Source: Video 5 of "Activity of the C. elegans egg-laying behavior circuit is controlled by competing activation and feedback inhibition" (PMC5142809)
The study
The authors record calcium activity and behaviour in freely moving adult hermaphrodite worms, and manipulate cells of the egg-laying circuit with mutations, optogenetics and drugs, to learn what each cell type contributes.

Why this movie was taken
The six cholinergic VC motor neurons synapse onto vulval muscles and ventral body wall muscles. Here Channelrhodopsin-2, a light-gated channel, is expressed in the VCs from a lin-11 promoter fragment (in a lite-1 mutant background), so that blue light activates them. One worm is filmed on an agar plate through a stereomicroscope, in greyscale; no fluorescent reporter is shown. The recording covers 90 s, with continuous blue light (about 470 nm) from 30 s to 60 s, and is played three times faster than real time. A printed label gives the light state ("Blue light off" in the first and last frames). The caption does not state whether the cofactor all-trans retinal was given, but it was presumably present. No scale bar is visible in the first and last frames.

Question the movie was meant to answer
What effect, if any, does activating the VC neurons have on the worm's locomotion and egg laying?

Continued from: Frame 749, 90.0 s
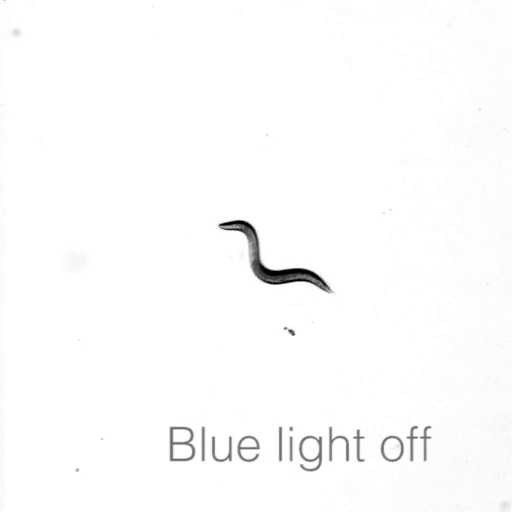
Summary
The worm crawls by passing alternating dorsal and ventral muscle bends from head to tail. The VC neurons contact both ventral body wall and vulval muscles, so they could affect crawling, egg release or both. Before light (0 to about 22 s by the labels), the worm crawled forward steadily at 3–4 s per cycle, without a pause or reversal. Within about 2 s of light onset, progress nearly stopped and the body shortened by about 10%. The posterior bend slipped back very slowly, shallowed and was almost gone by 43.8 s, leaving the body nearly straight and creeping only a few percent of its length in 10 s. The head kept bending, sometimes holding one curl for many seconds, but these bends mostly failed to travel. Light went off near 67.5 s. After a 1–2 s lag, a neck bend passed down the body, and forward crawling continued to 90 s with deeper bends and a slower rhythm, about 5 s per cycle. No egg was seen at any stage. Light covers half of the frames showing the worm, which is the stated 30 s at threefold speed and 30 frames per second. The labels therefore probably overstate durations by half (a baseline cycle is really about 2.3 s), and only about 15 s before and 15 s after light are shown.

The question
Partly answered. VC activation coincided with a strong, reversible arrest of body locomotion: the worm crawls at 0–22 s, almost stops by 23.4 s, is nearly immobile to 67.7 s, and crawls again by 70.2–75.2 s. No egg appeared beside the worm or on the agar where it lay under light, whereas newly laid eggs are plain in the companion recording that activates the HSNs, so VC activation did not cause visible egg laying here. Vulval muscle twitches cannot be excluded, nor is it known whether the uterus held eggs ready to lay. The HSN worm, under the same light schedule, kept sending bends along its body, which argues against blue light alone causing arrest. It is not a perfect control, because HSN activation itself speeds crawling in other work [PMC10081309]; a no-retinal control of this strain is still needed. *lin-11* is also active in other cells [PMC9253893], so expression of the fragment outside the VCs is a further uncertainty.

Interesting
1. The head keeps bending while the body is arrested (29.4–67.3 s). VC output may block wave propagation behind the neck, or reduced forward command may spare head circuits. The split is clear; its cause is not. Image calcium in body wall muscles, forward command interneurons and B-type motor neurons during VC activation.

2. The body is about 10% shorter soon after light onset and roughly 7–10% shorter later under light, then lengthens again after light-off, though not quite to its earlier length. In other work, activating cord cholinergic motor neurons shortens the worm and silencing them lengthens it [PMC6173582], so this favours raised muscle tone over lost drive. Moderate confidence, because a faded tail tip explains part of the change. Measure midline length in many worms, with and without retinal, and in VCs unable to release acetylcholine.

3. Crawling restarts after 1–2 s, but bends are deeper (about 1.6 times the baseline midbody curvature) and travel at about 70% of baseline speed for over 20 s by the labels. This outlasts the expected Channelrhodopsin-2 current, so transmitter, slow modulation, steering or a light response could be involved. Low confidence from one worm. Vary light duration and track recovery with VC calcium imaging and no-retinal controls.

